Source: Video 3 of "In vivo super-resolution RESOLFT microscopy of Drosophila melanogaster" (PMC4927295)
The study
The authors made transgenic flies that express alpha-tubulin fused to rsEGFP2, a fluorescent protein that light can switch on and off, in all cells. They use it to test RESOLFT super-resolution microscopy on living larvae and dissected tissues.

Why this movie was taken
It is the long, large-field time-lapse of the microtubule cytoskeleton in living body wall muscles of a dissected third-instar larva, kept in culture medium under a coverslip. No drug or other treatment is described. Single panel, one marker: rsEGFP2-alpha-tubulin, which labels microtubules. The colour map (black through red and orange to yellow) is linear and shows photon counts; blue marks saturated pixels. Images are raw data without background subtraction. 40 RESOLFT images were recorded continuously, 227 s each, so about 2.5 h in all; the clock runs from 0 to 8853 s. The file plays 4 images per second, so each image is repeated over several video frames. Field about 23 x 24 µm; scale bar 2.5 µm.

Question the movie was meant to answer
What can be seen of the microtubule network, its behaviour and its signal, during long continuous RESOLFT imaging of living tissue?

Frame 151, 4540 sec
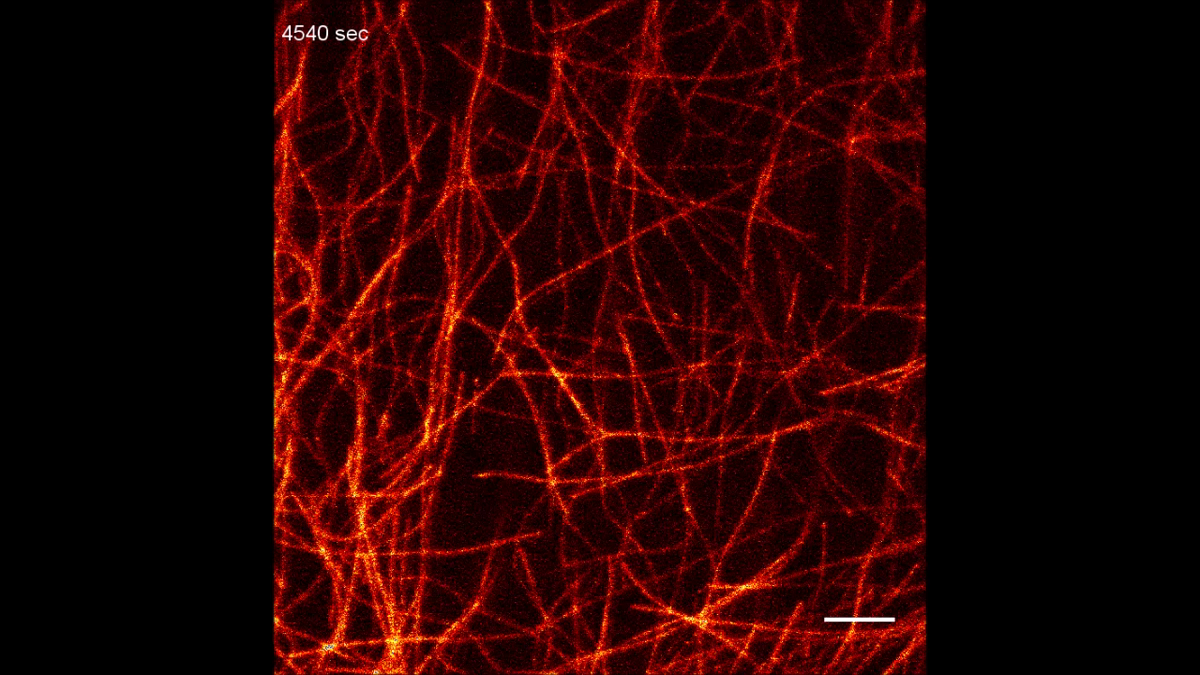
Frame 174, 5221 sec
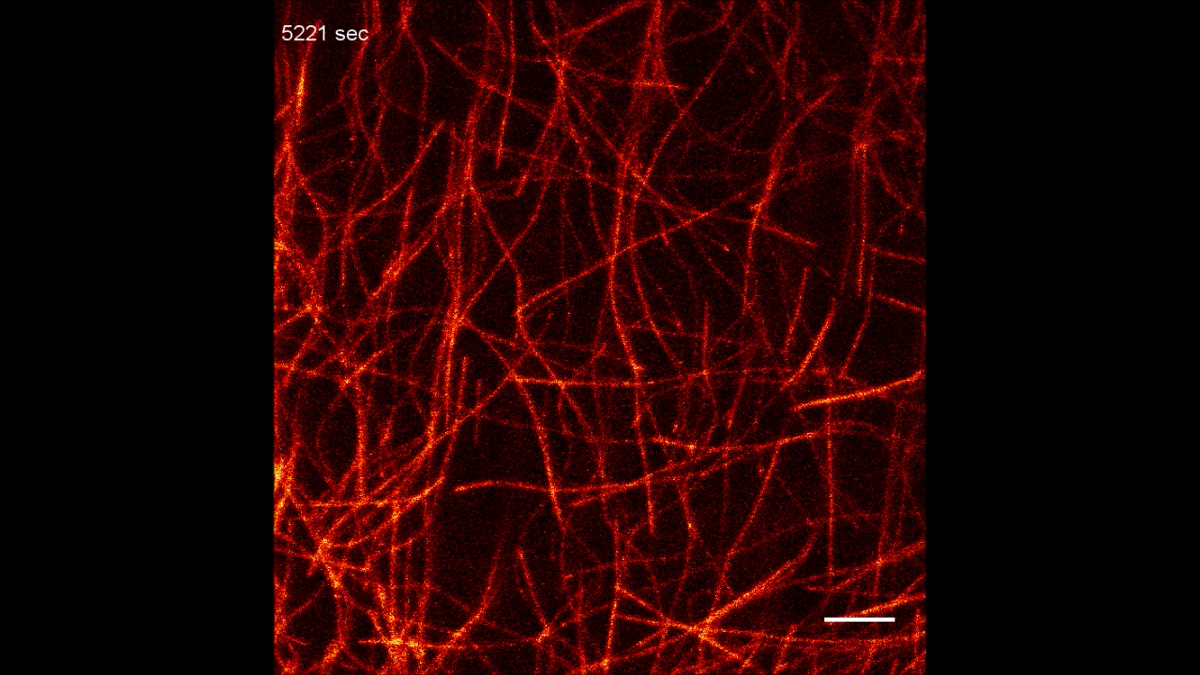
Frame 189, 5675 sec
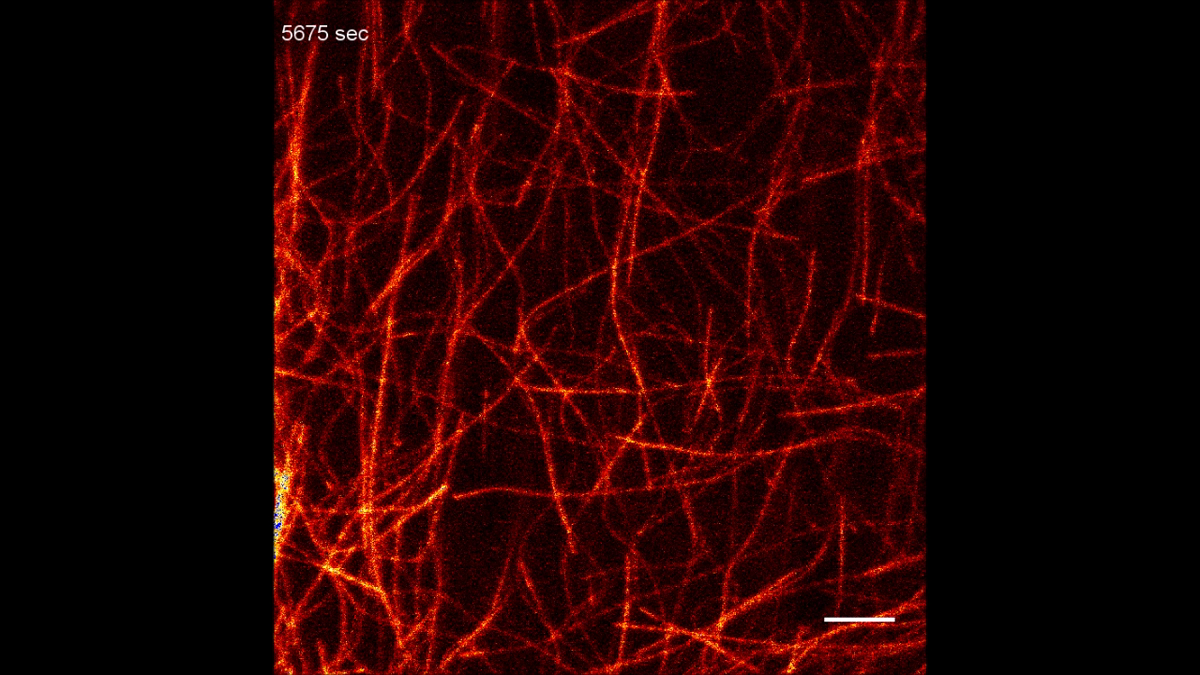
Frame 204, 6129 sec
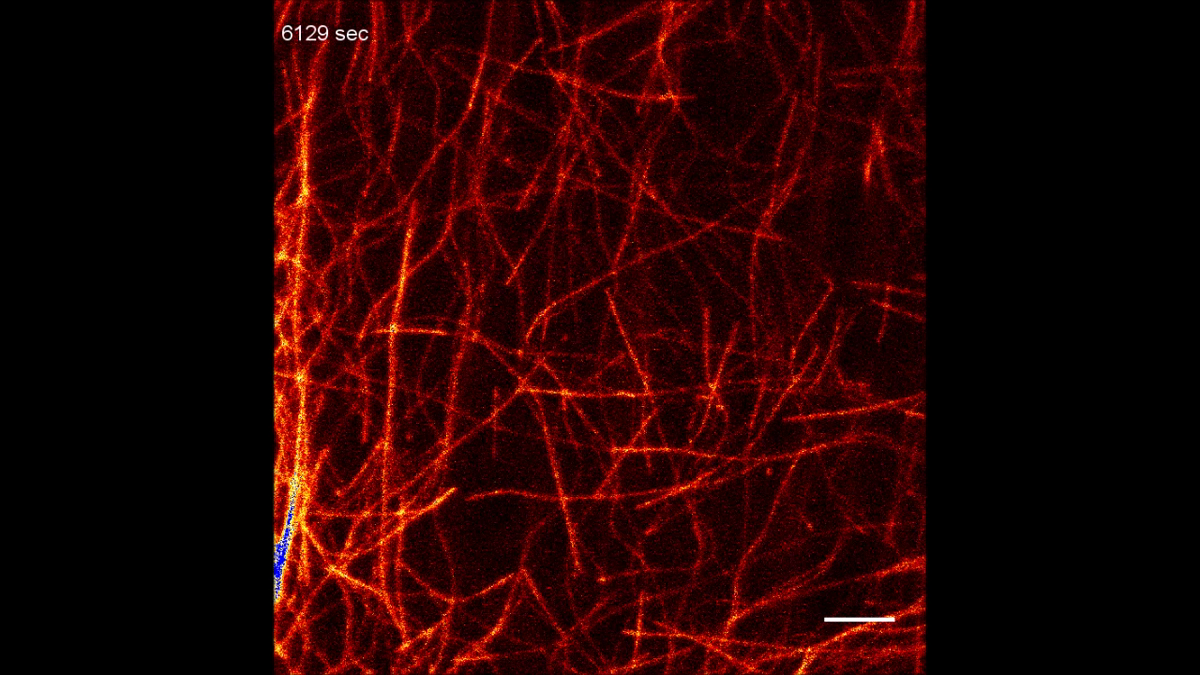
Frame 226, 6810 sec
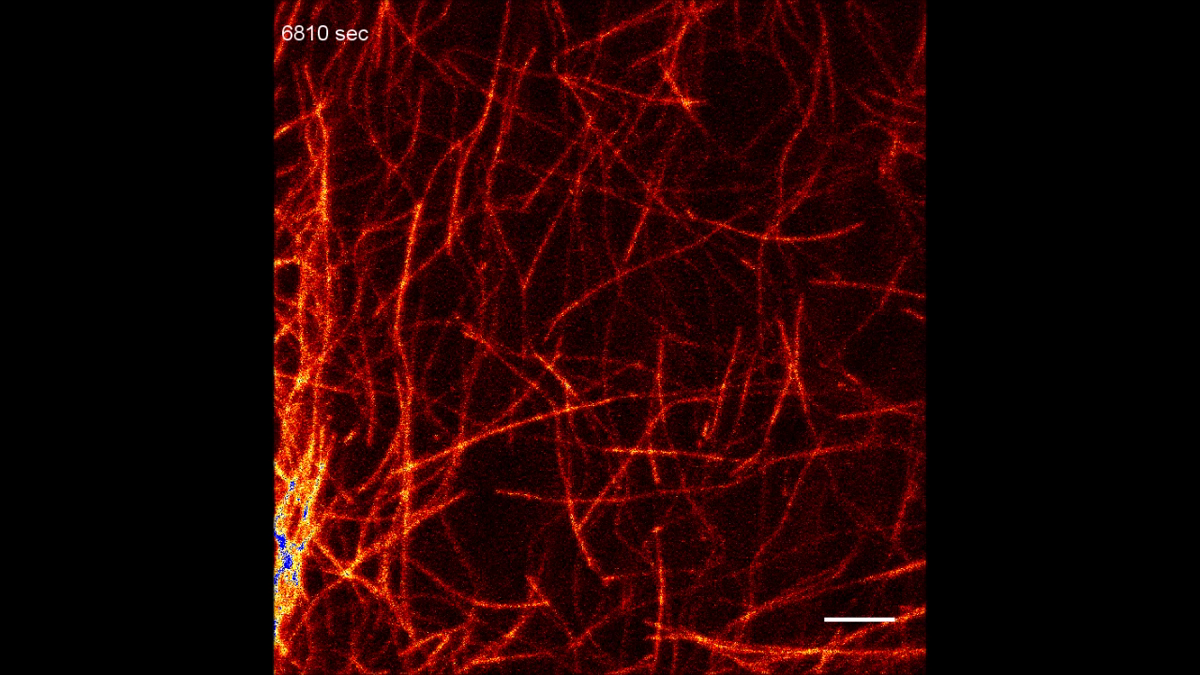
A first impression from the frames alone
Small closed microtubule loops beside the dense left-margin bundle, possibly a different compartment or cell from the open muscle lattice. Seen: from about 6583 sec to the end, ring-like loops roughly 1-2 µm across sit at the left margin at nearly the same height, next to a very bright bundle. A similar ring is visible at the margin at 4086 sec, but I cannot show that it is the same one. Over the same scans the central lattice replaces many of its tracks. Known: the construct is expressed in all cells, larval body wall muscles carry motor nerve terminals and tracheal branches, and microtubule loops associated with Futsch are described in fly synaptic boutons. Inference: the bundle and loops could belong to a motor terminal, or to a perinuclear or organelle cage in the muscle. The notes treat the bundle as something drifting into view and do not explain the loops. If the loops are presynaptic, stable neuronal and dynamic muscle microtubules share one field.

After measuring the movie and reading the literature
Round microtubule gap beside a dense bundle
In one 2.5-hour movie of living fly larval muscle, one ring of microtubules about 1.5 micrometres wide could be followed for about 42 minutes at the edge of the field, but it was not clearly longer-lived than the rest of the network, and no test available here can say which cell it belongs to.

The deciding tests cannot be run here: no nerve, nuclear, tracheal or muscle-only marker was imaged. The one test that could be run, whether the loops outlast the lattice, did not support the idea of a separate stable compartment.

Larval body wall muscle is filled with a lattice of microtubules. The first reader saw small loops at the left margin, late in this movie, and asked whether they belong to a nerve ending.

One ring is there. It has a dark centre in 12 of 12 scans over about 42 minutes and is about 1.5 µm wide. It can be called closed in 10 of those scans, because its left side first lay outside the field. A second gap below it is irregular and deforms. The ring at 4086 s is a different structure, judged from measured drift. So the count is one clear ring, in one of four movies.

Enclosed gaps are common: the detector finds 176 in the first scan, and some central gaps outscore the ring. Yet the ring is the highest-scoring gap in five of seven late scored scans that detect it, and it looks rounder than the polygons elsewhere. That counts against calling it ordinary, although bleaching weakens its competitors and roundness was not measured.

Stability is also mixed. Against 156 central patches, the ring correlates less than the median after one scan (0.77 against 0.87) and slightly more after seven (0.73 against 0.67, 62nd percentile); the second gap is at the 40th. This is no clear difference from the lattice.

The authors' overview gives context. A dense bundle lies left of the imaged region at the start and remains at 151 minutes. It runs into a hub whose microtubules spread through the same muscle, with many gaps along it; no nerve or string of boutons is evident by eye. Left-margin brightness follows the direction of tissue drift, and the bundle enters unbleached. I therefore favour muscle microtubules bending in a dense bundle, perhaps around an organelle (inference, about 60%). A nuclear cage fits poorly in size.

Microtubule loops in fly motor boutons are known from fixed, membrane-labelled tissue. What remains new is one live example of unknown compartment. The paper shows the bundle in Figure 4-figure supplement 1 but does not comment on it or on loops in the passages read. Verdict: a real but minor shape; the neuronal reading is neither supported nor excluded.

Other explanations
1. Motor-terminal (presynaptic) loops, about 15%. For: Futsch-labelled loops are known in larval terminal boutons; the construct is ubiquitous; ring 1 is round. Against: no isolated nerve or string of boutons is evident in the overview, and filaments splay into the muscle network; no clear extra stability. No membrane marker, so not excluded.
2. Chance overlap of filaments at different depths as the whole account, about 10%. For: gaps are very common; a 3D stack shows filaments at different depths projecting as gaps. Against: ring 1 holds place and approximate size in 12 of 12 scans.
3. Perinuclear cage of the muscle, about 10%. For: nuclei are caged in Fig. 1J. Against: ring 1 is about 1.5 µm wide and the caged holes are roughly 5-7 µm by eye. A nucleus above or below the plane is not testable.
4. Fine trachea or another cell, about 5%. For: round dark centre. Against: no continuing tube seen; no marker.
5. Imaging artefact, below 1%: repeated scans, drift and display saturation do not explain it; blue saturated pixels lie in the bundle below, not on the ring.

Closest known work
Nearest opened: PMC7027520. Futsch-labelled microtubules in larval motor boutons; loops in 23% of scored terminal boutons in controls. Same: microtubule loops at larval muscle. Differs: neuronal membrane stained with anti-HRP in fixed tissue, with weak muscle signal. Left as new: one live super-resolution loop of unknown compartment, followed for about 42 min.
PMC4927295 (source, opened): the bundle and gaps are visible in Fig. 4 supplement 1; loops not described.
PMC3055892 (opened by keyword): bouton microtubule bundles need TDP-43; no live loops in the passages read.
PMC6759837 (opened by keyword): live mouse muscle microtubules from static Golgi elements; no loops in the passages read.
PMC4270490 (opened by keyword): fly myonuclear position and microtubule organisation; no loops in the passages read.
PMC6529516 (not opened): Ringer and Futsch at the NMJ.
Seven searches returned no live report of closed loops in larval muscle, judged from titles and openings only.

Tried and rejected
The first ring map gave no output and was rewritten; that run reached its time limit, so scan 39 was not scored, and it cannot score rings closer to the edge than their radius. The score does not separate round rings from polygonal gaps. A coarse left-versus-centre persistence grid was replaced by 156 tracked patches. The overview was compared by eye and not registered. Roundness was not measured; no calls remained.

